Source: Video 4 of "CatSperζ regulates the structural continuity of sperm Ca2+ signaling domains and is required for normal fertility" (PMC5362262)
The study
CatSper is a calcium channel complex in the tail membrane of sperm. The authors made mice lacking one subunit of it, CatSper zeta (gene CatSperz), and compare their sperm and male fertility with those of heterozygous mice.

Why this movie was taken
It is part of a test of rheotaxis, the orienting of swimming sperm to fluid flow. Sperm from the cauda epididymis were capacitated in HTF medium for 90 min, loaded into a glass capillary and filmed at 37°C while negative pressure drew fluid through it. Two panels: A (top), CatSperz+/- (heterozygous, control); B (bottom), CatSperz-/- (null). An arrow in each panel marks the direction of fluid flow, left to right. The images are greyscale without a fluorescent marker. Recorded at 33 frames per second, 9 s movies; the file also contains repeated frames. The study used flow rates of 12-65 µm/s; the rate in each panel is not given. No clock or scale bar.

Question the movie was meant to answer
How do sperm of each genotype orient and move relative to the fluid flow?

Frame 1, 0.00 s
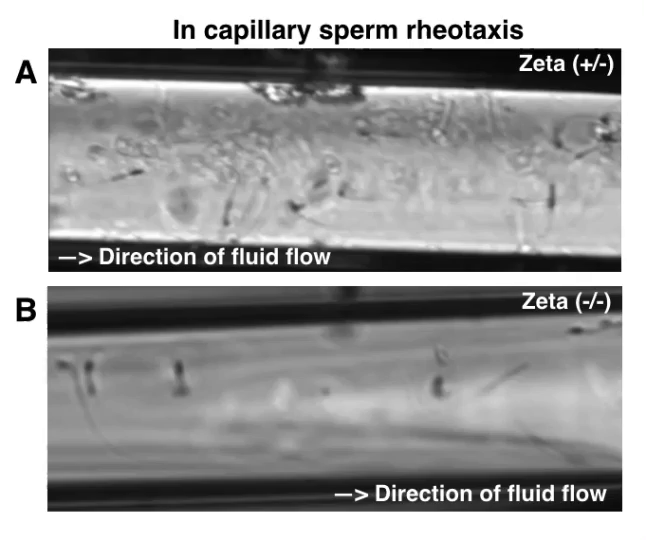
Capacitated mouse sperm sit in a capillary where drawn fluid gives them a direction to respond to. Each cell has a hook-shaped head, a mitochondria-packed midpiece and a long principal piece, whose membrane carries CatSper. In mouse sperm generally, capacitation raises internal pH and promotes calcium entry through CatSper, and the beat shifts toward the deep, asymmetric bends of hyperactivation. Rheotaxis is thought to be largely mechanical: near a wall, shear sweeps the tail downstream and turns the head upstream, while beating and rolling keep the cell advancing. The experiment asks whether losing CatSper zeta, and with it normal channel function and tail movement, weakens that turning or the upstream progress.

At this instant neither population shows a shared upstream heading. Heterozygous sperm lie at mixed angles, some across the flow, among rounded bodies that are probably other epididymal cells or debris. Null sperm are sparser; several dark heads or midpieces lie across the flow, and one long tail trails obliquely downstream from its head, as shear would tend to place it. The difference in crowding may simply reflect loading, and many tails are out of focus. One still cannot separate swimming from drifting or sticking to the glass.

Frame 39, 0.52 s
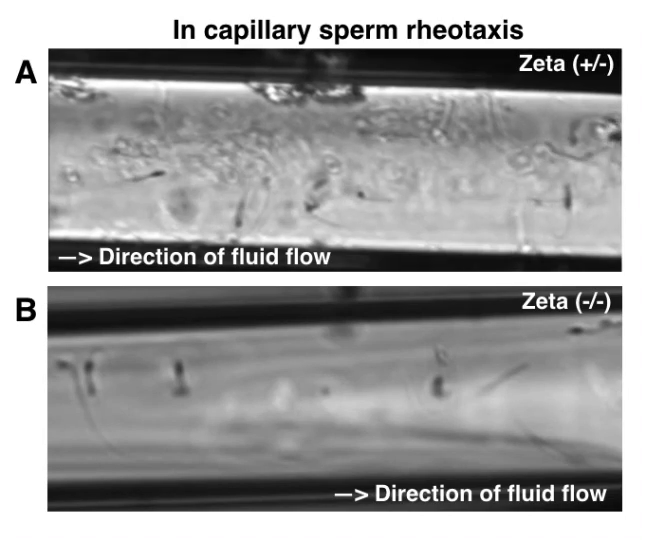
The flow is now carrying the heterozygous sperm downstream. Until about 0.4 s both panels hold one unchanging image, so all the movement falls in the last tenth of a second: the free cells then set off together, slowly at first, as they would if suction had just been applied. Cells at quite different angles keep their headings as they go, so drift with the fluid explains this better than swimming. Even a cell whose tail already trails downstream, the posture expected of an upstream-facing sperm, is swept along. Many rounded bodies around them stay put, probably because they adhere to the glass, where flow is slowest. Near the downstream clump, a thin tail-like process changes from fairly straight to sinuous, which suggests flagellar bending, although the current could also deform it.

The null panel does not change at all, so its stillness reports repeated frames and says nothing about adhesion, quiescence or a motility defect. Neither genotype has visibly turned upstream.

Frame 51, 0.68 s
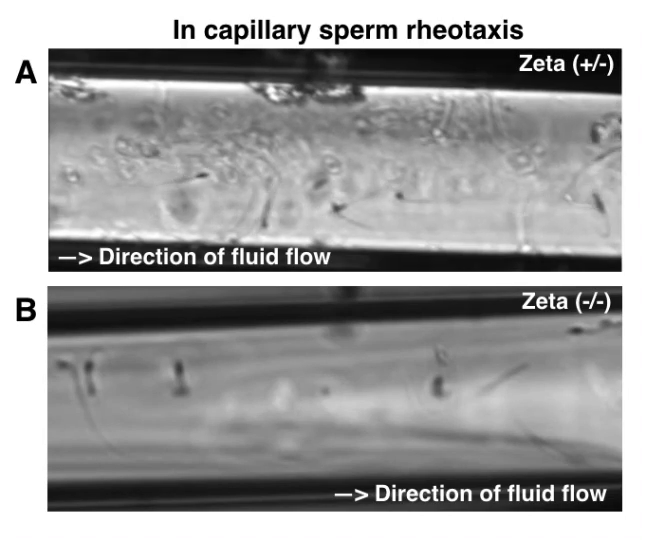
The flow keeps carrying the heterozygous sperm downstream, now faster than at its onset, and at the downstream end some tails change shape as they go. A thin flagellum beside the clump swings its downstream part away from the wall toward mid-channel within a few hundredths of a second, and in the most downstream cross-flow cell a process reaching upstream changes from straight to curled. Such quick, local changes suggest dynein-driven bending, though rolling or drag could contribute. The cross-flow sperm near the lower wall shows no such beat: its midpiece stays straight and its far tail stays hooked upstream while it drifts.

Cells advance unequally: a sperm with its tail trailing upstream, and so facing downstream, travels farthest, perhaps because swimming adds to the flow. A cell with the upstream-facing posture goes nearly as far, so its propulsion is not overcoming the flow. The most downstream cross-flow cell tilts, but this is not yet upstream turning.

The null panel is still an unchanged image, so it reveals nothing about genotype.

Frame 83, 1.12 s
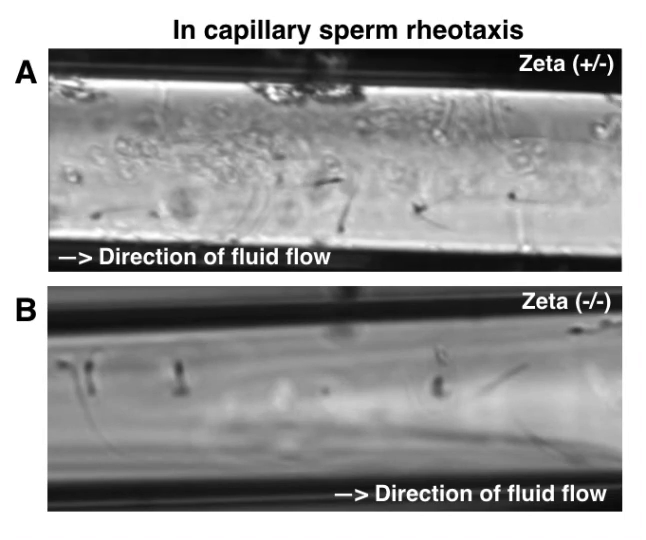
The flow still dominates the heterozygous sperm: every free cell that can be followed moves steadily downstream, and none makes upstream headway. Their speeds now suggest a correction: the downstream-facing sperm travels farthest, but it is also nearest mid-channel, and cells progressively closer to the lower wall move less. Faster flow away from the wall can explain this ranking without the added swimming proposed earlier, although depth is unknown.

The cross-flow cell near that wall has its head in slower fluid and its tail reaching into faster fluid. Its tail leans slightly downstream, the way shear would begin turning the head upstream, but the tilt is too small to call rheotaxis. A cell pair, or one sharply bent sperm, keeps its V shape while drifting, so shows little propulsion. New sperm enter from upstream, replacing cells carried out of view.

The null sperm remain motionless. With no moving cell or particle to confirm flow or playback there, genotype comparison remains premature.

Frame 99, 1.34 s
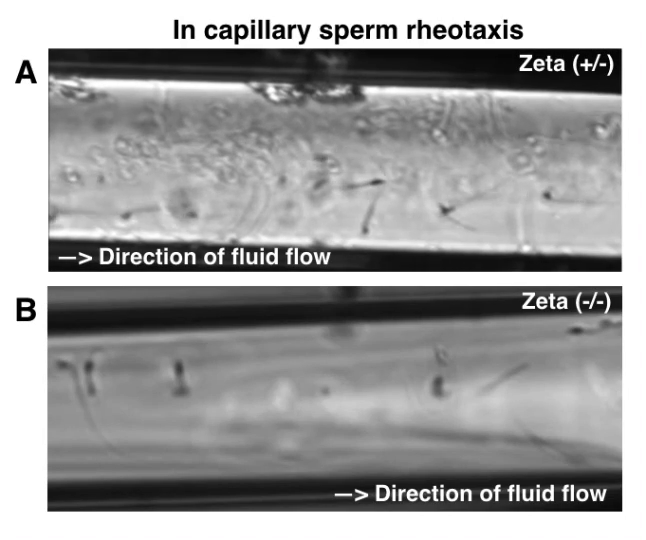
Flow continues to outpace propulsion in most heterozygous sperm, but one newcomer probably moves against it. At the downstream end near the upper wall, a faint shape, first dark and then bright, enters and shifts upstream while its neighbours go the other way; fluid could not carry it so, which makes it probably a swimming sperm. The other free cells drift downstream more slowly than before, all losing roughly a third of their speed together, so the flow itself has probably weakened. The downstream-facing sperm overtakes the cross-flow sperm's tail without visibly deflecting it, so the two probably lie at different depths. An out-of-focus body farther from the lower wall travels about as far as this sperm, again favouring faster mid-channel flow over added swimming.

The ranking by wall distance is not exact. The V-shaped pair, its joined heads upstream and tails trailing, moves less than a sperm upstream of it that lies closer to the wall; weak thrust could slow it, but so could slower fluid near the glass above or below. The cross-flow sperm keeps its slight tilt without turning further.

The null panel is unchanged, so its rheotaxis remains untested.

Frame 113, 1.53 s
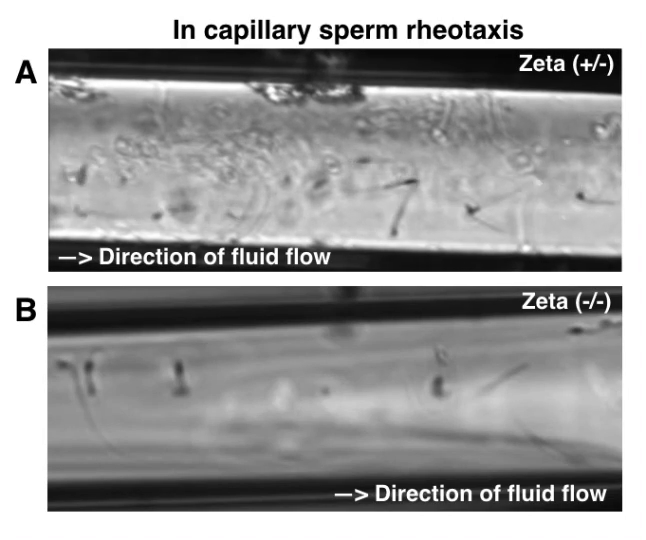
The newcomer keeps moving against the flow that carries every other trackable heterozygous sperm downstream. It shifts upstream and away from the upper wall, crossing the trailing tail of the V-shaped pair, while its outline alternates between a bright spot, a loop and a paler blur, as a beating and rolling cell would look just out of focus. Active thrust is therefore the likeliest force, though its head cannot be identified.

The other cells keep their headings. An out-of-focus body nearer mid-channel travels farthest and the downstream-facing sperm next, which again suits faster flow away from the wall. The cell already facing upstream is carried nearly as far, so its swimming, if any, is too weak to hold position. The cross-flow sperm near the lower wall keeps the same lean, giving no new sign of shear-driven turning. The V-shaped pair keeps its form and still lags, without resolving whether weak thrust or slower fluid holds it back.

The null panel is unchanged and provides no test of rheotaxis.

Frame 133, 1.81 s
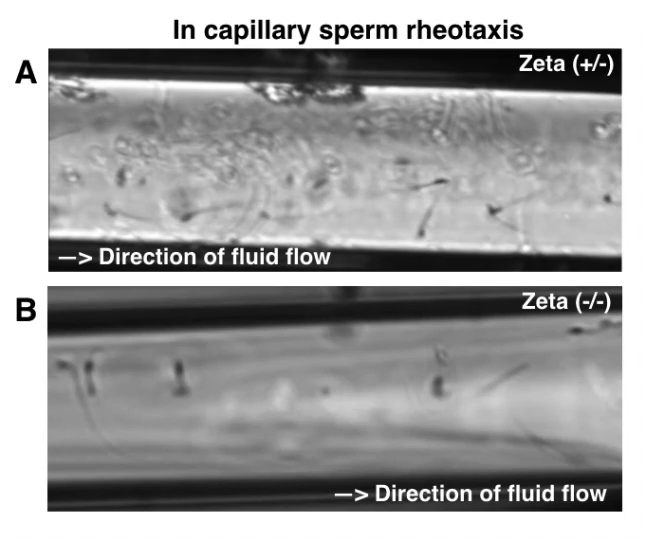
One heterozygous sperm continues upstream while all its trackable neighbours are carried down. The small swimmer slips past the V-shaped pair's tails to the lower wall, still gaining ground upstream and flickering between bright and dark, which fits beating or rolling through focus.

More of the drifting cells now show the posture rheotaxis should produce. Near the lower wall, at least three sperm, two of them in the upstream group, have their heads upstream and their tails trailing downstream, and the V-shaped pair points the same way. Shear near the glass could favour this alignment, yet none of these cells was seen turning, so they may have arrived already oriented. Their posture brings no upstream progress: most move about as far as the cross-flow sperm, so any thrust is weaker than the flow.

The V-shaped pair still lags even that cross-flow sperm, which lies closer to the lower wall; weak thrust or a slower fluid layer remains possible. The cross-flow sperm keeps the same lean. The null panel is unchanged, so the genotypes still cannot be compared.

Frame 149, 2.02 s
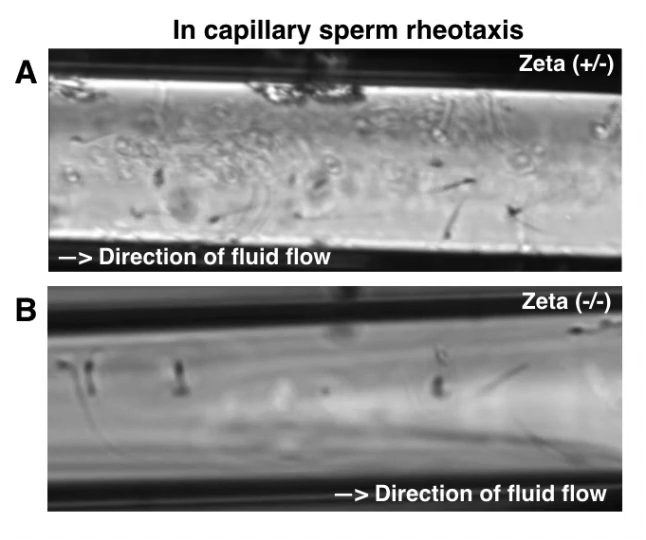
The heterozygous swimmer now works upstream along the lower wall, between the V-shaped pair and the cross-flow sperm. Its body appears as a short bar, then a sharp L-shape, then two separate spots within about a tenth of a second, which favours deep flagellar bending, perhaps with rolling, as the source of thrust. Its gain is slower here than before.

Flow still overrides propulsion in the other sperm. Another sperm enters farther from the lower wall, tail first with its head upstream, so it is being swept backward in the rheotactic posture. Like the others, it was not seen turning and may have been oriented already. One upstream-facing sperm near the lower wall travels at least as far as the downstream-facing sperm nearer mid-channel. This weakens the earlier ranking by distance from the visible wall; unseen depth in the capillary probably also sets each cell's speed. The cross-flow sperm keeps its lean, and the V-shaped pair still lags as one tail fades from view.

The null panel is unchanged and uninformative about rheotaxis.

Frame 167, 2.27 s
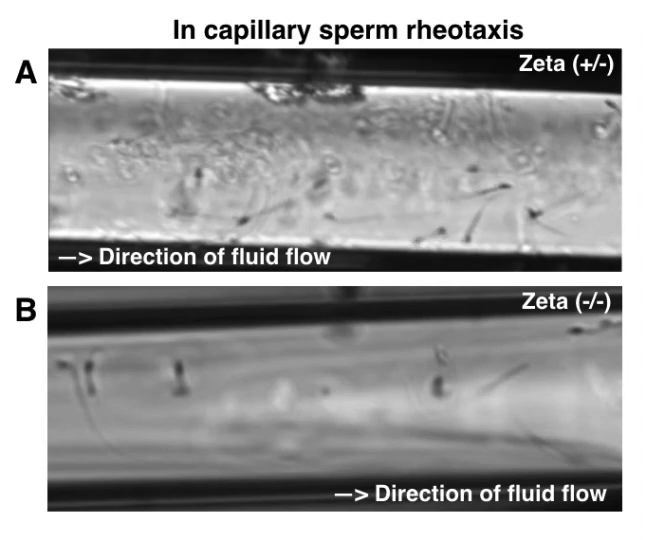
Two heterozygous sperm now swim clearly against the flow at once. The one at the lower wall moves upstream past the head of the cross-flow sperm, which drifts the other way; its leading dark end stays upstream and a thinner body follows, the rheotactic posture with thrust that wins. Passing so close in opposite directions is hard to explain by local flow alone.

The second comes in from the downstream end near the upper wall. A compact dark spot, probably the head, leads upstream, and the body behind it arches, fades and reappears as two dark points, as beating through the focal plane would make it do. Slower fluid near the walls probably helps both.

The other free cells are still swept downstream, including those that face upstream. The V-shaped pair now keeps pace with the cross-flow sperm, weakening the idea that its own thrust was slowing it. The null panel is unchanged, so no genotype comparison is possible.

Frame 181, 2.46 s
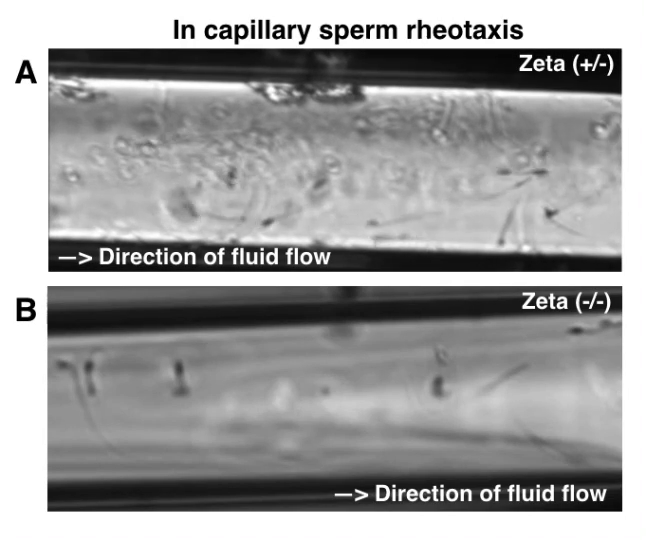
Both heterozygous swimmers keep resisting the flow. Beside the lower wall, the first moves farther upstream while the neighbouring cross-flow sperm is carried down. Its body kinks, fades and straightens along the way, as beating and rolling would make it do. Near-wall fluid is slower, which probably lets modest thrust win.

The swimmer from the opposite wall makes less headway here but slants toward mid-channel. A wavy tail becomes visible trailing downstream behind it, the rheotactic posture with active bending. It then blurs into an arch, probably leaving focus, and comes so close to the downstream-facing sperm that the two are hard to separate.

Other upstream-facing sperm are still swept backward, so orientation alone is not enough. The V-shaped pair lags the cross-flow sperm again, reviving weak thrust or slower fluid as explanations. The null panel is unchanged and uninformative.

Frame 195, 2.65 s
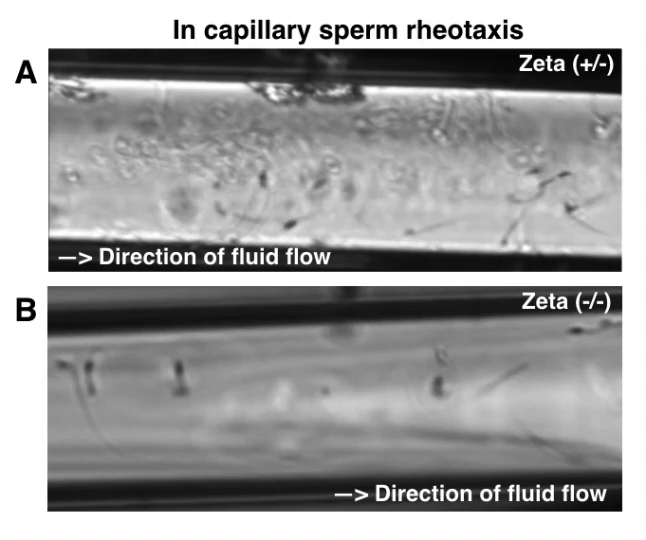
Heterozygous sperm behave in two ways here: some swim against the current while their neighbours are swept back. The swimmer at the lower wall keeps gaining ground upstream, passing an upstream-facing sperm that drifts the other way. It then angles toward mid-channel, bends into an arch and blurs as it leaves focus. Passing so close in opposite directions makes different propulsion more likely than a difference in local flow, although depth may contribute.

Beside the downstream-facing sperm, a separate dark body drifts downstream with it. The swimmer from the upper wall threads between these two, and its strongly curved flagellum then appears on the lower-wall side of them, so it has crossed most of the channel while losing no ground.

The cross-flow sperm's head now almost stalls near the glass while its tail swings by more than ten degrees downstream, renewing support for shear-driven turning. The V-shaped pair outpaces it, weakening the case for that pair's upstream thrust. The null panel is unchanged.

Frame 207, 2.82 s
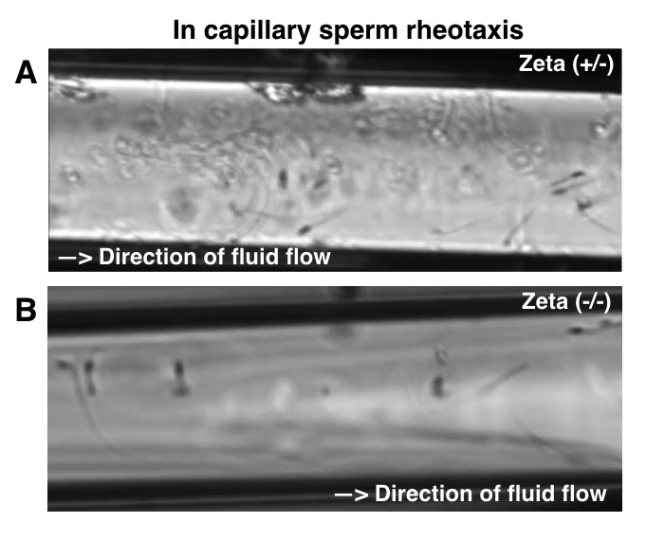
The heterozygous sperm that came from the upper wall now swims upstream below the downstream-facing pair of cells, and the strongly curved flagellum of the last note is its own. That flagellum straightens, then kinks the other way, and two dark points, probably head and mid-tail, shift steadily upstream as the outline fades from focus. Dynein-driven bending plus upstream displacement fits active thrust, while the surrounding cells still drift downstream. The first swimmer, farther upstream, also keeps going and slants away from the lower wall.

The body beside the downstream-facing sperm crosses to its other side and lies parallel to it, both still drifting, which supports a separate cell.

The cross-flow sperm's head barely moves while its tail keeps swinging downstream, further strengthening the case for shear turning it upstream; adhesion at the head could provide the same pivot. A nearby upstream-facing sperm is swept back much farther, so alignment still does not guarantee progress.

The null panel is unchanged and uninformative.

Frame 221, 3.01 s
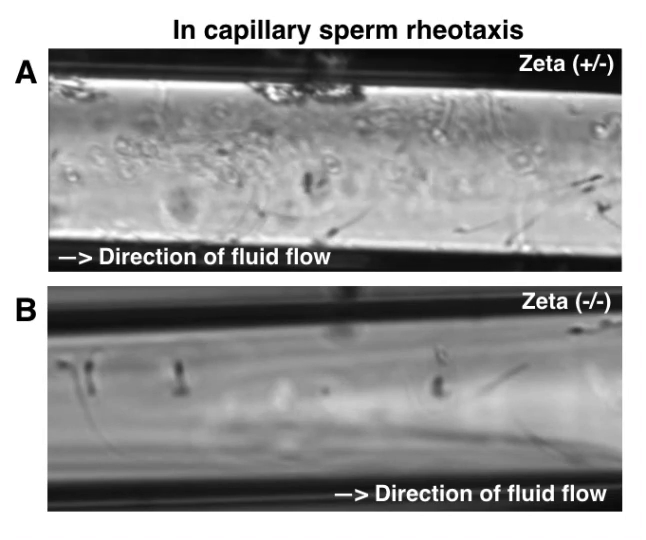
Heterozygous sperm keep advancing against the flow well into mid-channel, so upstream swimming is not confined to the slow fluid beside the visible side walls. The swimmer that came from the upper wall shifts steadily upstream while its outline goes from one compact spot to two, as beating or rolling through the focal plane would produce. The first swimmer has meanwhile crossed from the lower wall toward the upper one, still heading upstream. Both may be close to the glass above or below, where flow is slower. A third dark shape beside the upper wall at the downstream end also moves upstream, so it is probably another swimmer.

Upstream-facing neighbours still drift backward. The cross-flow sperm's head stays almost still while its tail swings on, now about 45 degrees to the flow after starting nearly across it. This is the turn rheotaxis needs: the tail swept downstream, the head left pointing upstream. Nearby cells are still carried along, so brief adhesion of the head probably supplies the pivot and shear the torque.

The null panel is unchanged and uninformative.

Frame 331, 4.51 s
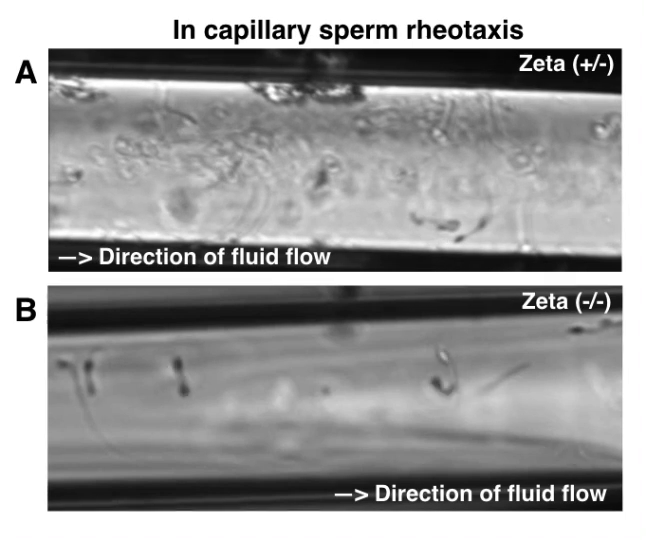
Heterozygous sperm now show sustained upstream swimming. The first swimmer runs along the upper wall to the upstream end and out of view by about 3.6 s, having crossed nearly nine-tenths of the field against the flow. The second crosses the upstream half and has covered almost four-fifths of the field by 4.10 s. A third advances from the downstream end, bending repeatedly, then turns toward mid-channel and drops in beside the tail of an upstream-facing sperm. Their shapes alternate between arches, bars and paired spots, so beating drives them.

Most other cells lose ground. The cross-flow sperm comes free at about 3.1 s and drifts off with its head upstream and its tail only 30-40 degrees from the flow, so its attachment was temporary and its turn outlasted it. An upstream-facing sperm near the lower wall and a linked or overlapping pair beside it are also swept back.

This panel freezes at 4.10 s and the null panel starts at 4.51 s, so they run in sequence. In the first new null frame a curved tail joins one cross-flow cell to the bright structure above it, and a second cell tilts; bending, rolling or flow on tethered cells could explain this.

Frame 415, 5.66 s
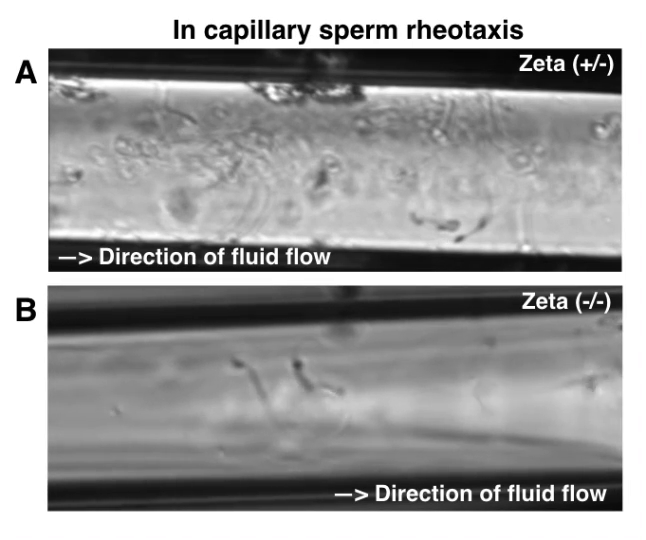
The null sperm are being swept downstream, yet one beats strongly enough to gain ground briefly. The two upstream-most cells travel together, hardly moving at first and then several times faster, as if suction is being applied, so neither was stuck to the glass. The long-tailed cell keeps its head upstream and its tail trailing, and its drift shows that alignment without enough thrust fails here too. Behind its neighbour, the cell that had tilted bends deeply but is carried downstream until it overlaps that neighbour's rear.

The curved cell behaves differently. Its body bends into an arch, straightens and re-curves while it crosses the channel, and between about 4.8 and 5.1 s it shifts upstream by roughly as far as the long-tailed cell drifts the other way. Sliding free argues against the tethering I suggested earlier and favours dynein-driven beating, so losing CatSper zeta does not abolish motility or all upstream progress. In other work, sperm lacking a cytosolic CatSper subunit keep a working but reduced or altered channel [PMC10055175]. The gain is not sustained: the cell holds place, is carried downstream as the flow strengthens, and blurs. The heterozygous panel stays frozen.

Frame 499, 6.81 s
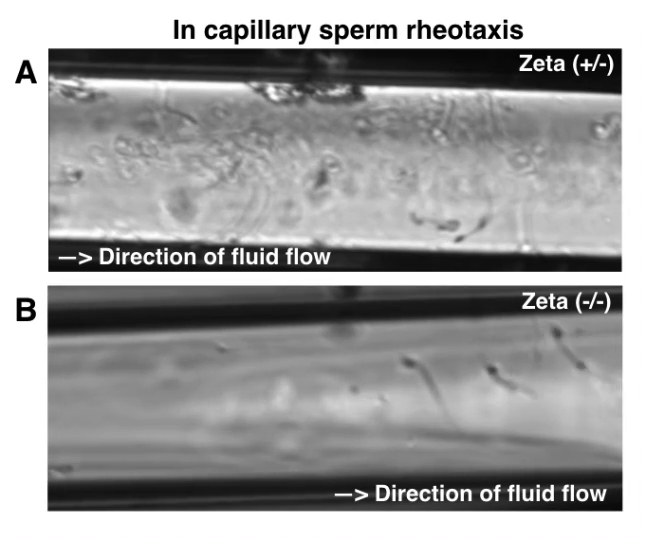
At least one null sperm can counter this flow, while the others lose ground. Near the upper wall at the downstream end, a cell comes into view with its darker, head-like end upstream. It first gains a little ground against the current, slips back slightly, then recovers. Its body meanwhile arches, straightens and tilts, so dynein-driven beating is the likely force, probably helped by slower near-wall fluid. It could be the curved cell that faded earlier, and it shows that rheotactic posture and resistance to flow can survive loss of CatSper zeta. It mostly holds station, without sustained upstream progress.

The two upstream-facing cells are swept steadily downstream. One small drifting body keeps nearly their pace, but another moves about half as fast again, so weak thrust or slower fluid at their depth may hold them back. The long-tailed cell keeps one shallow curve throughout. Its neighbour's front part stays nearly fixed in shape while a curled process, its distal tail or the beating cell that overlapped it, appears and vanishes behind it. Weak or distally confined bending could explain their failure, but one short clip cannot assign that to genotype.

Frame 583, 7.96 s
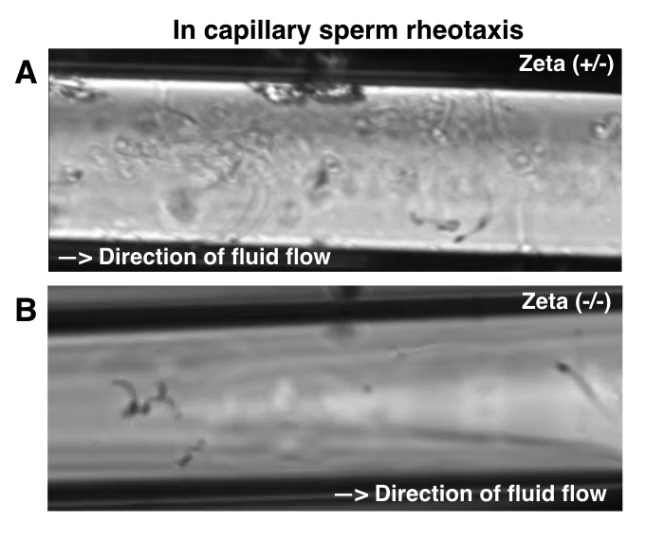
Flow carries most of the null sperm downstream, though flagellar bending clearly continues in some. The long-tailed cell keeps its head upstream and a shallow, only slightly straightening curve while being swept backward. A small bright body nearer mid-channel starts behind it and overtakes it. Weak thrust could slow the cell, but so could slower fluid at its depth. The other upstream-facing sperm is swept out of view faster still.

The station-holder near the upper wall blurs, reappears near its old position with the same slant, then disappears, so sustained upstream progress remains unproven.

New null sperm arrive upstream. In mid-channel, a tightly curved form becomes an arch, then two bent processes with dark bodies between them, drifting downstream overall but more slowly than the cells and debris around it. It is probably two overlapping or linked sperm, with active bending and rolling. Such bending shows motility and perhaps some thrust, but neither hyperactivation nor rheotaxis. The heterozygous panel remains frozen.

